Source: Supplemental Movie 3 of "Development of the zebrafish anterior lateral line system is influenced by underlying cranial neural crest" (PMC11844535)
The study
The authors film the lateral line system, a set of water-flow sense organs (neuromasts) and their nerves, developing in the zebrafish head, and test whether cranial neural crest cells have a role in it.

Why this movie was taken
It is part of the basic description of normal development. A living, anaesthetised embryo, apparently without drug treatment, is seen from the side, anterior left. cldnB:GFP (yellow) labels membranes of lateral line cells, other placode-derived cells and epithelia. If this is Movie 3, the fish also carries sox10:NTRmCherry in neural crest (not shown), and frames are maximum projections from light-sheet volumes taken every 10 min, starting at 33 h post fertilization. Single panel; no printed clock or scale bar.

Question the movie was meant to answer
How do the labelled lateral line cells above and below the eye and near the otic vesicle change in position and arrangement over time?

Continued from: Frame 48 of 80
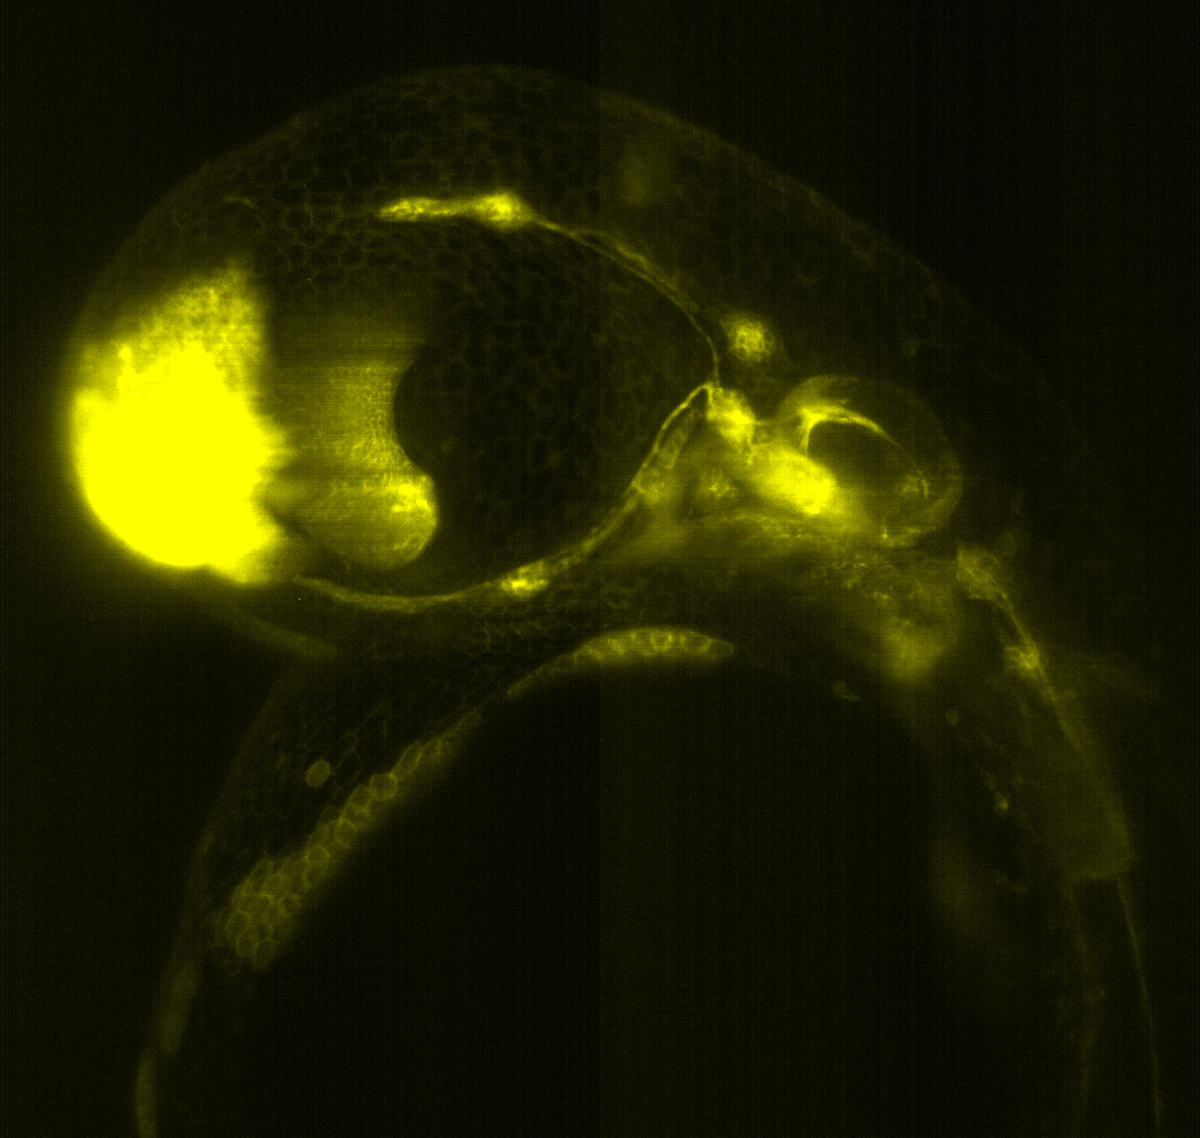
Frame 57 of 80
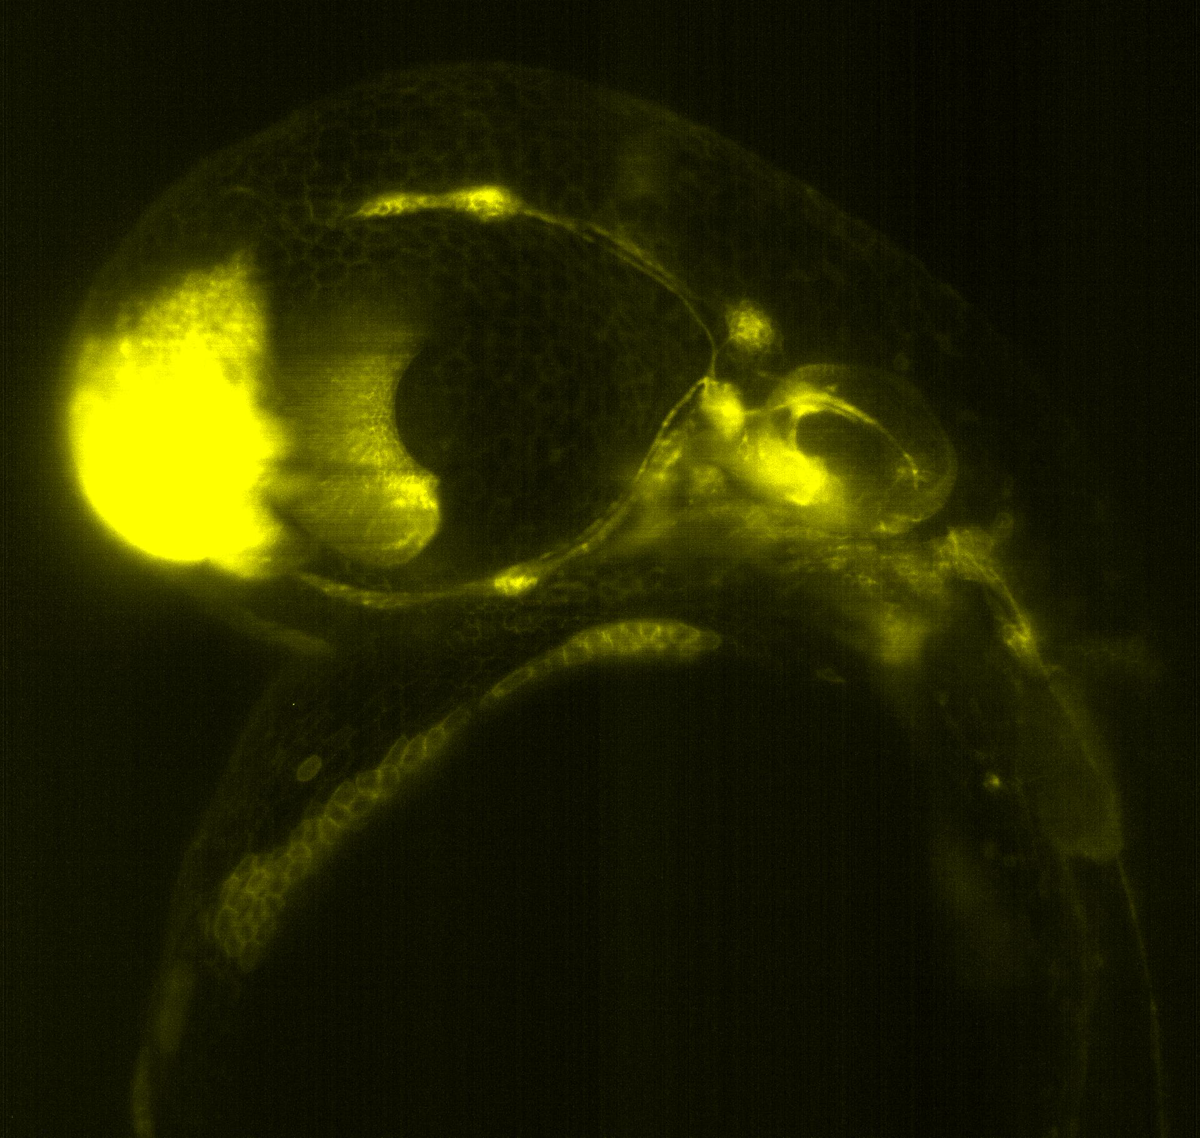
The infraorbital line begins to part into two. Its cells between the focus beneath the eye and the length nearer the snout thin out, and the membrane signal there falls by nearly half in the second part of the interval, leaving a front group ahead of a faint connecting strand. The focus itself stays compact and creeps slightly forward. Leaders may be pulling away from cells that are condensing, although thinning or stretching of the cord would look similar. Nearer the junction, the broad strand narrows against its thin partner, perhaps as cells pack together or move along it.

The supraorbital primordium is still migrating, slowly and evenly, with no sign that it has settled. Over roughly 90 min, if frames are 10 min apart, its tip creeps above the eye and gains slightly more ground than the bright rear focus, even after allowing for a small head drift. Front and rear clusters stay joined by a thin bridge, consistent with two organ precursors that have not yet parted. The strands behind them remain slender, as connecting cells would.

The knot above the junction is still tethered by its fine thread, and its clustered centre remains rosette-like. In the ear, the rear end of the labelled arc sharpens and looks forked while keeping its distance from the rear wall, so no growth is evident.

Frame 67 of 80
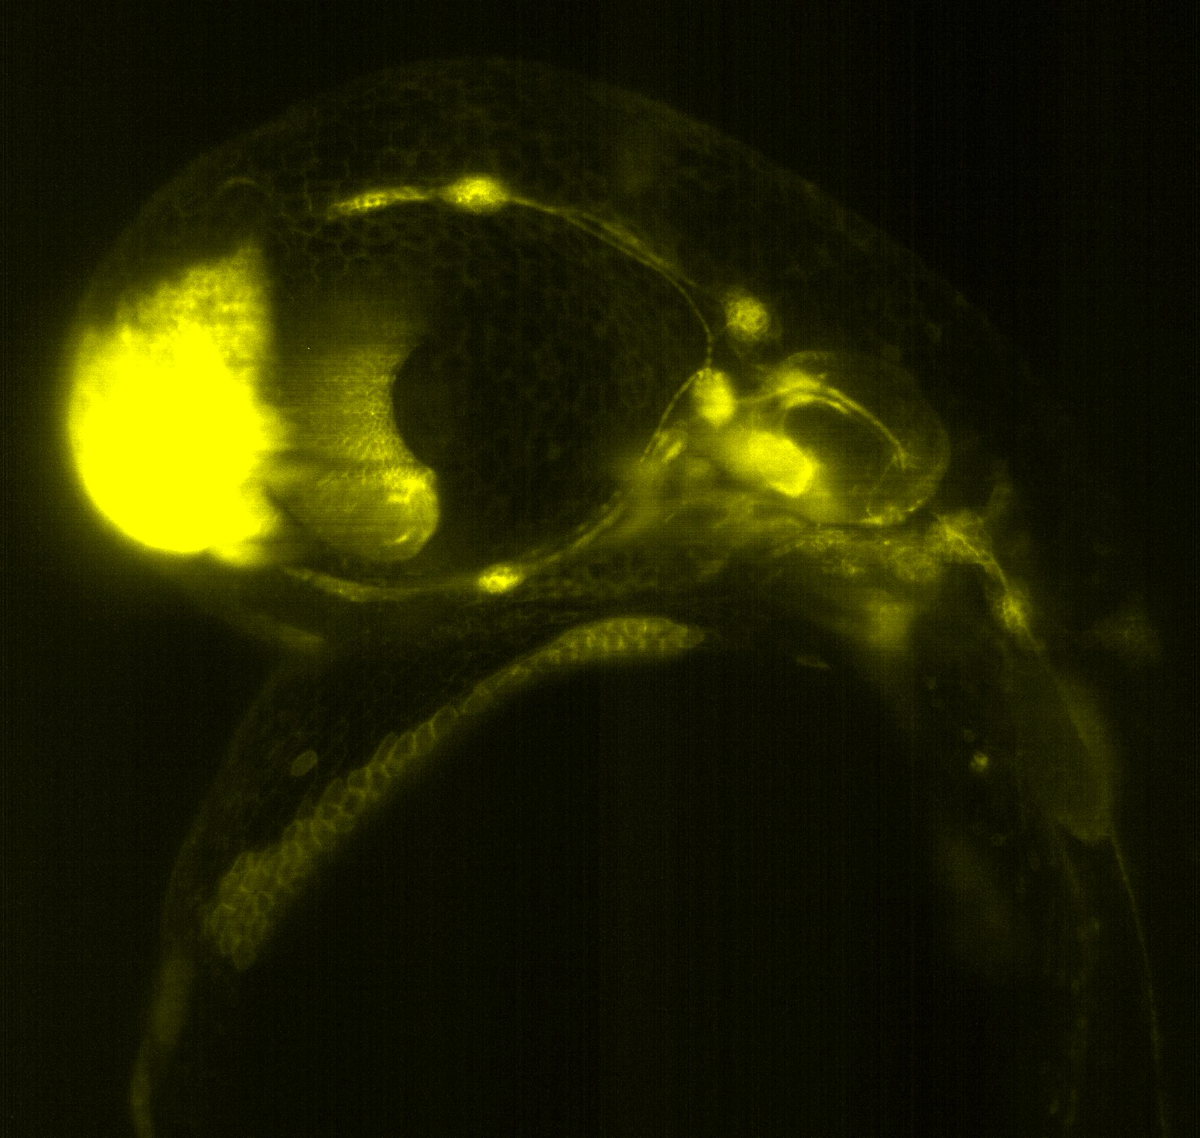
The supraorbital primordium now appears to be parting into two. If frames are 10 min apart, over roughly 100 min its front cluster advances above the eye by nearly twice the distance of the rear cluster, which still creeps forward but becomes rounder and more compact. The two had moved more nearly together before, so the rear cells are probably slowing to settle as an organ precursor while the leaders migrate on. The bridge between them thins markedly but persists, so separation is incomplete.

Behind the eye, cells of the broad infraorbital strand gather into a small, elongated cluster that becomes distinct about midway through and persists. It may be another organ precursor assembling within the line, although a clump of cells in transit would look similar. The focus beneath the eye stays compact and moves toward the snout by clearly more than the skin just below it, while the strand ahead of it fades further.

The labelled tissue where the two arms meet has rounded into an ovoid body, now set off from the larger mass beside the ear by a clear dip in signal. The arms' threads converge on it, so it may be the ganglion, or an organ precursor. The knot above rounds up around a bright centre, strengthening the rosette reading. A faint outer strand of the supraorbital cord reaches toward its upper side, separate from the lower thread that joins the cord near the junction.

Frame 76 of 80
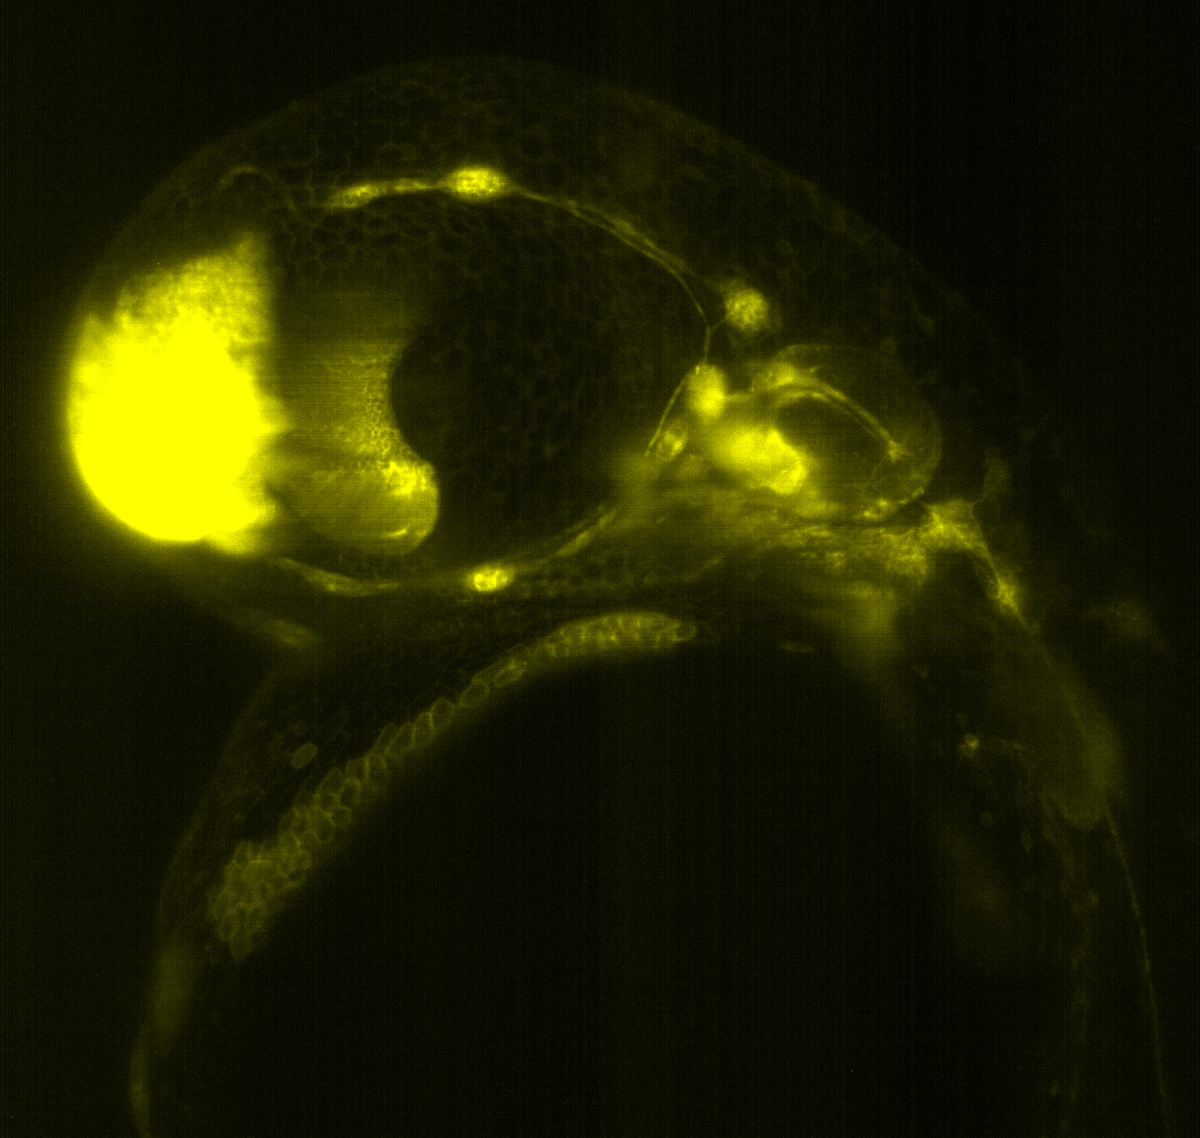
The supraorbital line seems to be shifting from migration to organ assembly. Over roughly 90 min, if frames are 10 min apart, its front cluster moves little more than the head's drift, so the advance noted earlier has nearly stopped. Its rear part thins while the membrane signal gathers into a short, bright core, which suggests that these cells are now compacting too. The rear cluster nearly holds its place and stays rounded. Both remain joined by a slender bridge, probably connecting cells.

The knot above the junction now shows several cell-sized bright points. Its lower thread sharpens and meets the supraorbital cord at a clear fork, although a cell process and a fine chain of cells would look alike. The faint outer strand toward its upper side is a separate link and is harder to follow.

Behind the eye, the infraorbital cluster becomes rounder, with a paler middle, consistent with continued packing into an organ precursor. The focus beneath the eye stays compact and creeps slightly toward the snout, partly with the surrounding skin. The group ahead of it is joined to it only by a very faint strand, and a small bright point has begun to show in that front group. Hair-cell fate cannot be read from these membranes.

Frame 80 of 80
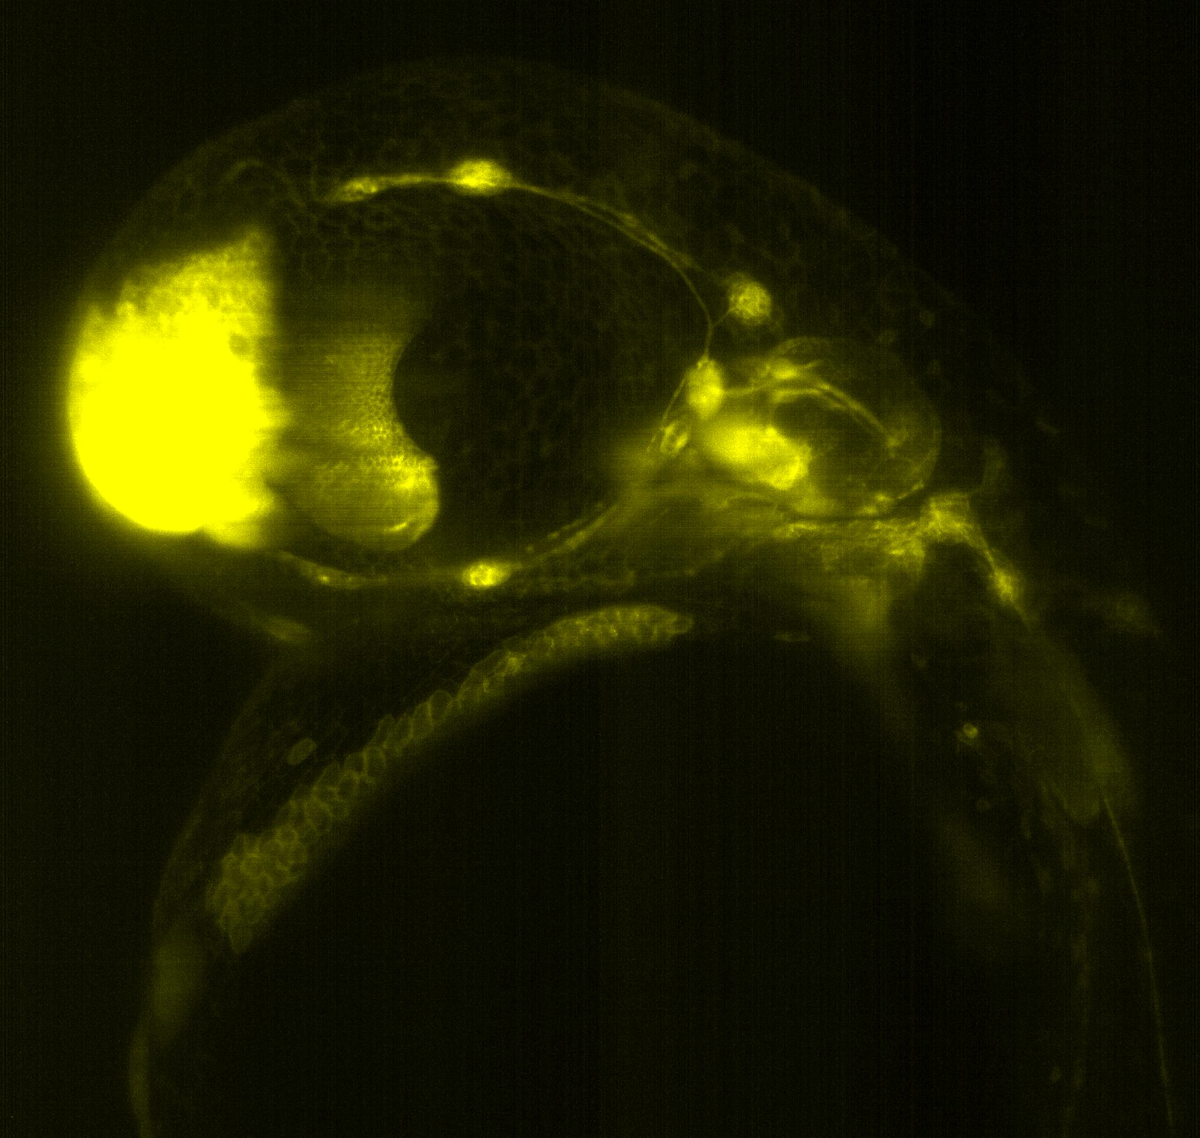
The lateral line is mainly holding its pattern now, with its cells reorganising locally rather than travelling. Over about 40 min, if frames are 10 min apart, the two supraorbital clusters shift little more than the head does and stay joined by their slender bridge. This supports the earlier reading that migration has nearly stopped, although so short an interval cannot exclude a pause. The knot above the junction remains rounded and tethered.

The clearest change is in the front infraorbital group, where the small bright point brightens and shifts slightly toward the snout as the thickening around it narrows, while the focus beneath the eye barely moves. Its cells may be converging while the group still creeps forward, but one point does not establish a new organ.

Behind the eye, the cluster keeps its bright rim and paler middle. The movie ends with several likely organ precursors linked by thin strands; their maturation remains unshown.

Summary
Lateral line primordia, known from other work to arise from cranial placodes (PMC12824826), spread over the head as connected epithelial groups and condense into likely neuromast precursors. If frames are 10 min apart, the movie runs about 13 h, from roughly 33 to 46 hpf; the caption's 33 to 52 hpf would instead need about 14 min per frame, making every time here some 40% longer. Both arms had already left the ear-side cluster at the start. The supraorbital primordium crossed above the eye, its tip fastest between about 3 and 4.5 h (frames 18 to 28), stretching into front and rear foci and trailing slender strands. It then slowed. By about 11 h (frame 67) the rear focus had rounded up and lagged behind the leaders, and by 13 h both foci were nearly stationary but still bridged. The infraorbital arm was already beneath the eye. Its cells condensed into a focus that was compact by about 6 h and crept toward the snout, while from about 9 h the cord ahead of it thinned and left a front group with a small bright point. A cluster behind the eye followed. A rosette-like knot near the junction rounded up early, the tissue where the arms meet rounded into an ovoid, and a focus brightened on the line behind the ear. Tracked migration and local assembly therefore overlapped. Forces and hair-cell fate were not visible, and nerves could not be told from other thin strands.

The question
The movie answers this partly, and most clearly for position. Frames 1, 18 and 48 show the supraorbital group advancing above the eye and becoming long and thin; frames 67 and 80 show two compact clusters on a shared strand. Below the eye, frames 1 and 8 show a cord without separate organs, whereas frames 38 to 80 show a compact focus that moves slowly forward relative to nearby skin, and by frames 57 to 80 a front group joined to it only by a faint strand. Near the otic vesicle, the knot compacts and remains tethered, the tissue at the arms' junction separates from the larger ear-side mass as an ovoid, and cells behind the eye gather into a small ring by frame 80. Individual cells cannot be followed, the snout end is masked by intense forebrain signal, and neural crest is not shown, so mechanism remains open.

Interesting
1. The knot above the junction moves dorsally, as the ear also does, and its distance from the arms' junction roughly doubles. Its thread shares a fork with the supraorbital cord, visible by frame 18 and drawn out long and fine by frame 80. Tissue growth may be stretching a shared tether. I am fairly sure of the separation, unsure of the cause. Single-cell photoconversion and a nerve reporter would identify the thread; cutting it would test for tension.

2. A labelled arc crosses the otic vesicle from frame 1, when it nearly reaches the rear wall; later it is thicker and ends short of that wall. A thread joins its front to the ovoid where the lateral line arms meet. In zebrafish, canal projections grow into the vesicle as fingers of epithelium (PMC10273346), but this could also be an overlying lateral line strand or nerve; confidence is low. Optical sections with otic and nerve markers would decide.

3. Large, outlined cells over the front of the yolk begin as separate patches and appear as a nearly continuous band by frame 80. They may be hatching gland cells spreading, or tissue turning into view. Confidence is moderate for the change, low for identity. A hatching-enzyme reporter and 3D tracking would test both.

